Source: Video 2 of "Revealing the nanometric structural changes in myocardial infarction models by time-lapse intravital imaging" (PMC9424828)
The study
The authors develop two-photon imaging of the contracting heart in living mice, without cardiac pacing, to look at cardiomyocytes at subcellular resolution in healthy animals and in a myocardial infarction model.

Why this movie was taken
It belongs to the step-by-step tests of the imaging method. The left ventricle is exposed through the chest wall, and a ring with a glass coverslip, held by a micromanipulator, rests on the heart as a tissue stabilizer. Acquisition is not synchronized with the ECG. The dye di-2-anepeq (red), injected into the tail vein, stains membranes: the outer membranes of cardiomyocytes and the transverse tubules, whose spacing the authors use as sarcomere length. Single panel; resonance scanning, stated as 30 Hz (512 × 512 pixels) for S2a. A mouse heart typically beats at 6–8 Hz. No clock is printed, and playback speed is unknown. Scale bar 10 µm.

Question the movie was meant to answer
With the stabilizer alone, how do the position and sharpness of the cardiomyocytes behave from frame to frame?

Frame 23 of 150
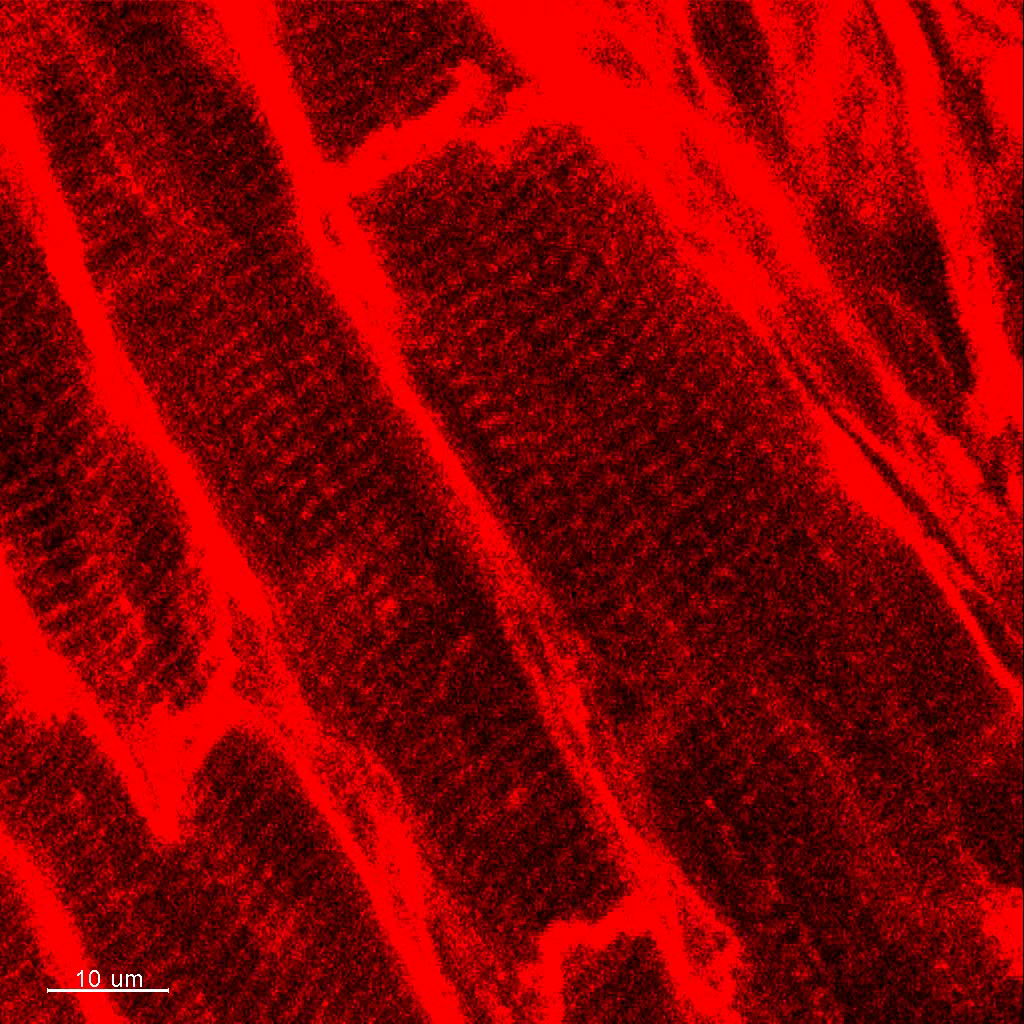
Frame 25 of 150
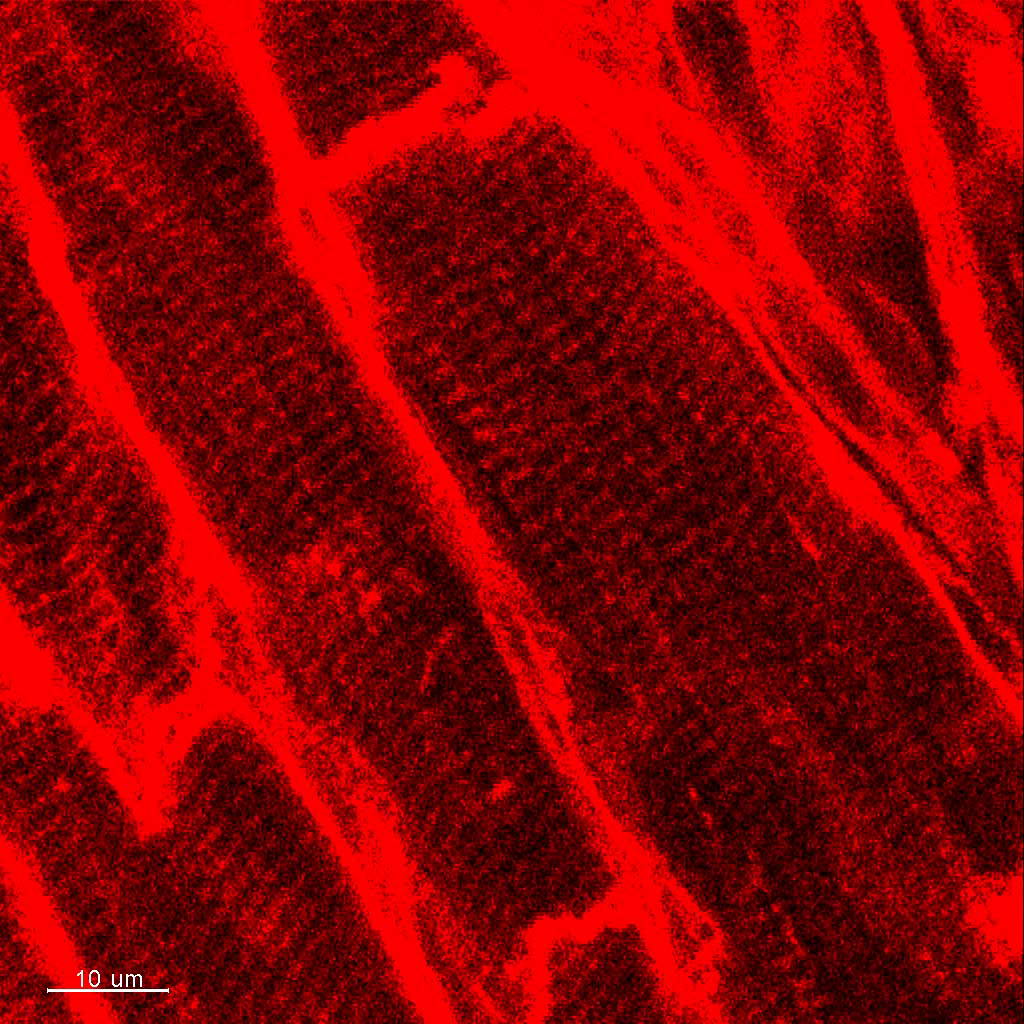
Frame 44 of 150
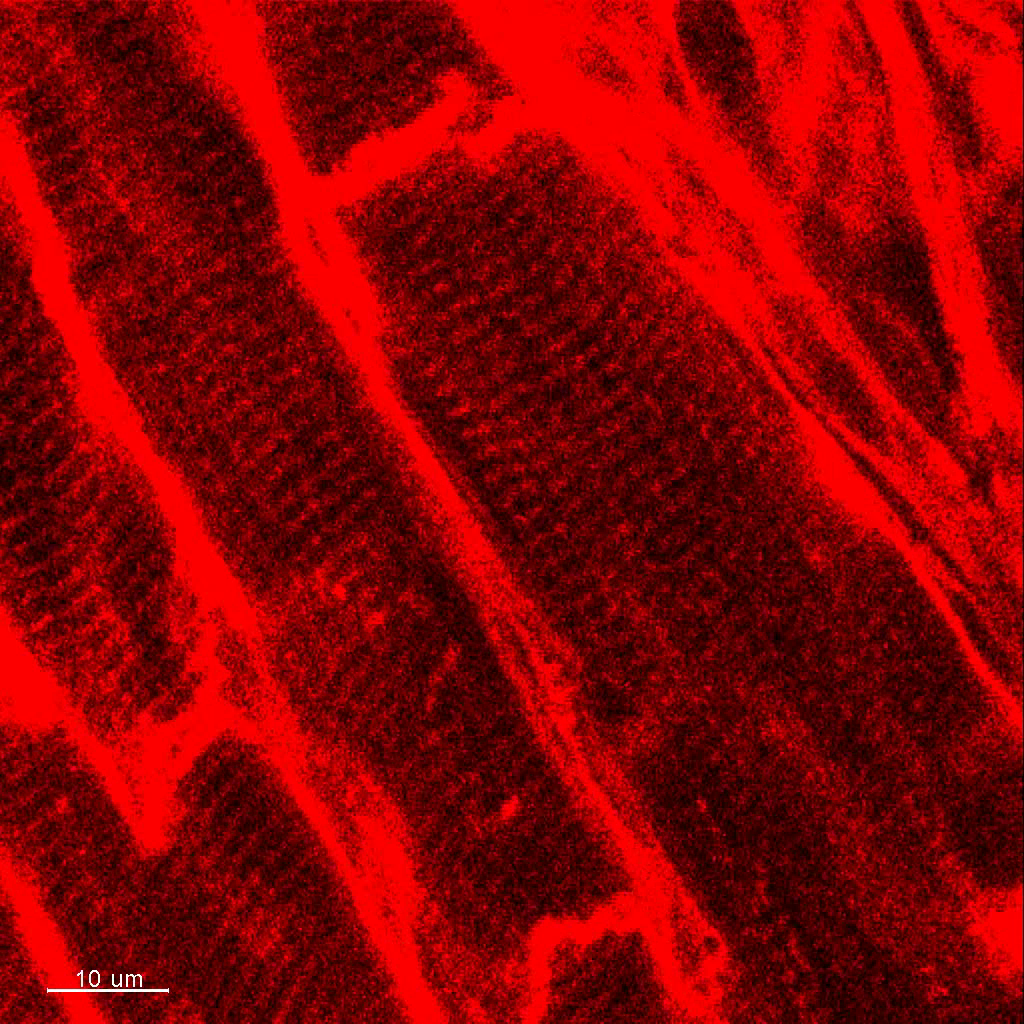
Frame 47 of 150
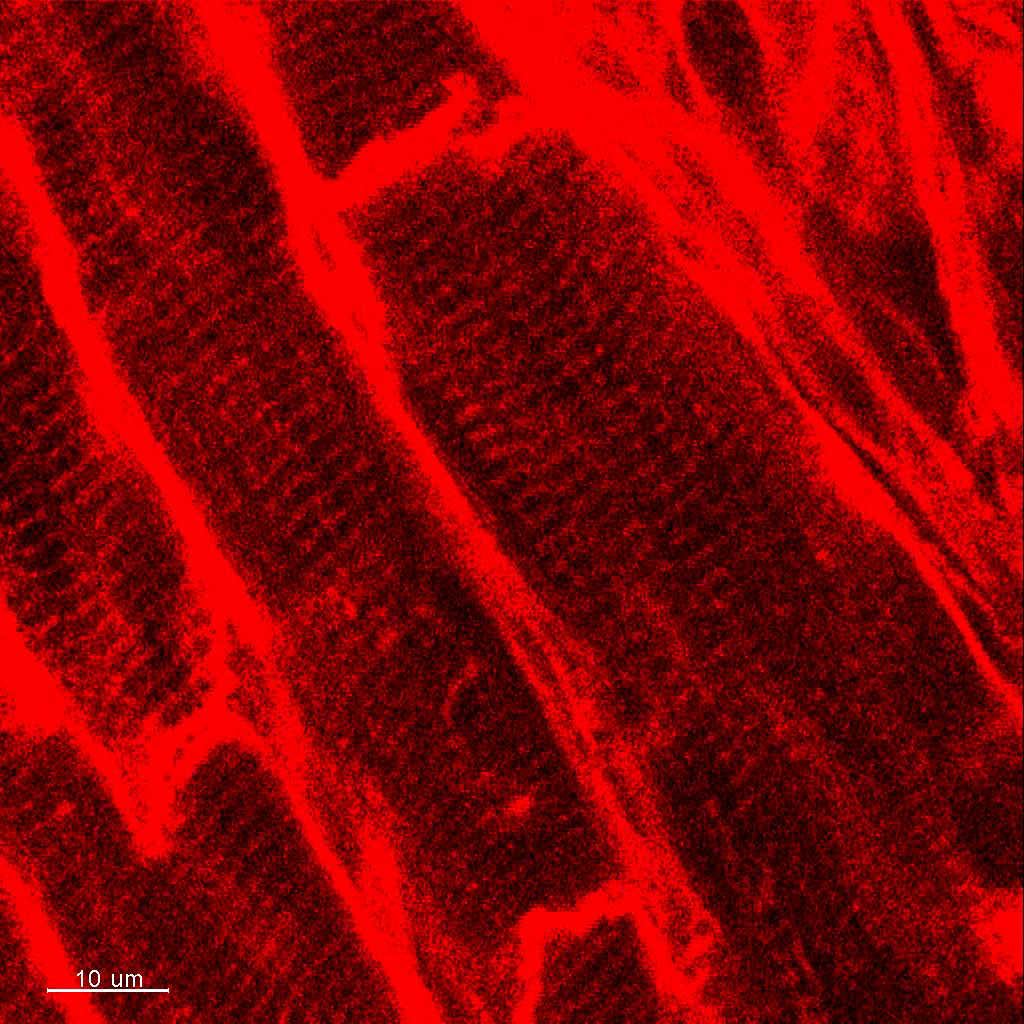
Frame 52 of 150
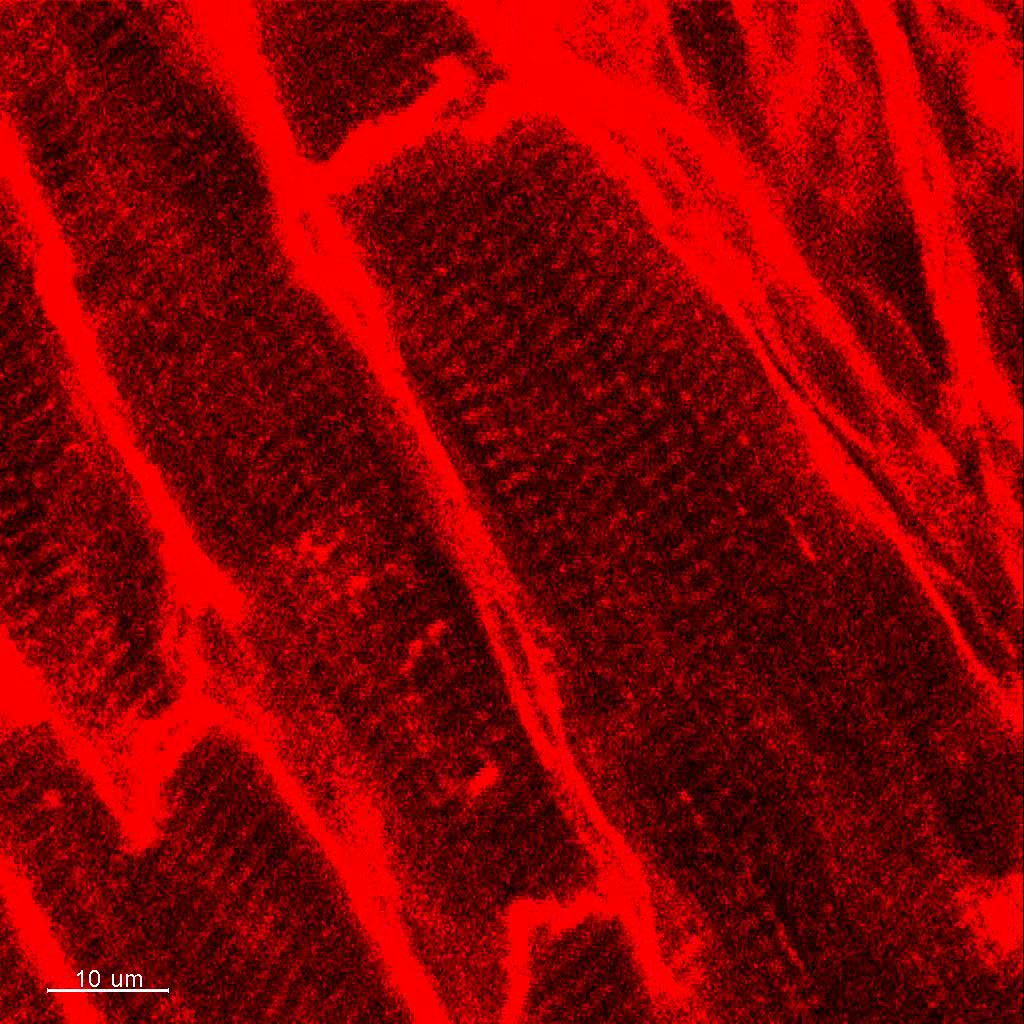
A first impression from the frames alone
The cell end that is pulled and released is the end where the contraction wave then starts. Seen in the notes: the far disc is drawn about 4 µm outward by about frame 32, sarcomeres near it lengthen by roughly 8-10%, most of the displacement recovers by frame 37, and shortening begins at that same end about frame 44. Inference: a cell beyond the disc contracted first, and either a calcium signal crossed the disc after a delay or the stretch and release triggered calcium release. Established: in damaged cardiac muscle, quick release of stretched sarcomeres can start triggered propagated contractions. This single ordered sequence would link mechanics to wave initiation between in-series cells.

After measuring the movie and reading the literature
Heart cell end stretched shortly before contraction wave
In one nearly quiet patch of a living mouse heart, one muscle cell's lower end was stretched about 9% and released, and a slow contraction wave then began at that same end; but a second cell contracted with no prior stretch and another stretch was followed by nothing, so the pull is not shown to be the cause.

The needed tests come first. To say that a pull starts a wave, one must see the cell beyond the disc contract, follow many pulls and waves, record calcium and ECG, and block coupling or stretch channels. None can be done with this movie. The one test that could be run, counting events in the same field, did not support the claim: 1 of 2 contracting cells was stretched beforehand, and 1 of 2 pulls was followed by a wave.

What is seen is solid. In one cell, the lower end, marked by a bright intercalated disc, is drawn outward from frame 27, peaks at frame 32 (3.2-3.6 um) and is fully back by frame 37. The last 25 um lengthen by 8.9%; in frames 60-150 the same measure never exceeds 2.5%. Striation spacing, measured separately, rises from about 2.0-2.1 to 2.26 um. The end then rests for about seven frames. At frames 43-44 shortening begins within 10 um of the same disc, spacing falls to about 1.6 um, and the band runs to the far end at 6.2 um per frame, about 185 um/s at the stated 30 Hz. The first reader's sequence is confirmed, except that recovery is complete.

The likely biology is a calcium-release wave in a muscle cell of a poorly beating patch. The large right-hand cell shows no clear twitch for 150 frames. The pull most likely comes from a contraction just beyond the disc: muscle there is compressed by up to 17% at frames 31-34. That region is at the frame edge and its striations could not be measured, so this is inference. 

Against a causal pull: muscle 20-25 um from the disc was stretched about as much as the end and did not start. The top-left cell shortened by up to 20% from frame 53 without prior stretch; its left side is off-field. A 7% stretch at lower left at frames 52-59 was followed by no contraction there through frame 147. Crossing of the disc by calcium or current is also untested; in permeabilised perfused rat heart, waves stayed within single cells.

The paper does not report the event in the text, Figures 1-4 or Supplementary Figures S3-S5. Two other movies opened cannot test it. I judge it a real, unreported single case of a known kind; the link between pull and wave remains unproven and is probably not causal.

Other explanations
(1) Chance order of separate waves, or both cells excitable from one shared cause (calcium overload, light damage): about 80%. With two ends, starting at the pulled one is roughly an even chance; counts are 1 of 2 each way. (2) Calcium or current crossing the disc after a delay: right place and order; against, the end rests about 7 frames, and waves in permeabilised rat-heart myocytes did not pass to neighbours (PMC9842683). About 10%. (3) Stretch or release triggering: right order, 9% stretch; against, muscle 20-25 um from the disc was stretched 8.7% (5-10 um: 8.4%) yet did not start; the top-left cell needed no stretch; a 7% stretch gave no wave. About 10%. (4) Artefact: kicks at f11, 24, 49-50, 75, 89, 114, 140 are whole-field shifts without shortening in the right cell; drift or focus cannot give a travelling fall in spacing to 1.6 um. Under 3%.

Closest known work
Nearest opened: PMC9842683 (passages): agonal calcium waves in saponin-treated perfused rat heart, 117.8 um/s, asynchronous contractions, confined to single cells. Same: travelling contraction along a myocyte within a whole heart. Differs: rat, ex vivo, permeabilised, calcium imaged, no stretch of a cell end before a wave in the passages read. PMC6062622 (passages): spontaneous waves in rat trabeculae that synchronise between cells; drugs, no disc mechanics. PMC7758443 (passages): model of stretch acting on calcium waves; cites Wakayama 2001 on stretch and quick release in trabeculae (title only seen). PMC6079295 (passages): in vivo calcium in beating mouse heart; no such waves in passages returned. PMC2216350 not available. Left as new: sarcomere-resolved in vivo view of one end-stretch followed by one wave, n=1.

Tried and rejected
First disc tracker lost lock at f31 (correlation 0.78); replaced by dense flow, template and striation FFT, which agree. Spacing beyond the disc: patch too small, scatter 1.6-2.7 um. FFT in bottom-left and TLb patches too noisy. My earlier statement that the top-left wave runs opposite is withdrawn: its middle shortens at f53, lower part f54, top f55; its left side is off-field. Small stretch clusters at frame borders and during kicks treated as edge or motion effects. Lower-left motion at f144-150 is cut off by the end. Video1's clock gives 30 Hz; the main movie has no clock, and if it were ECG-gated the real speed would be several-fold lower.

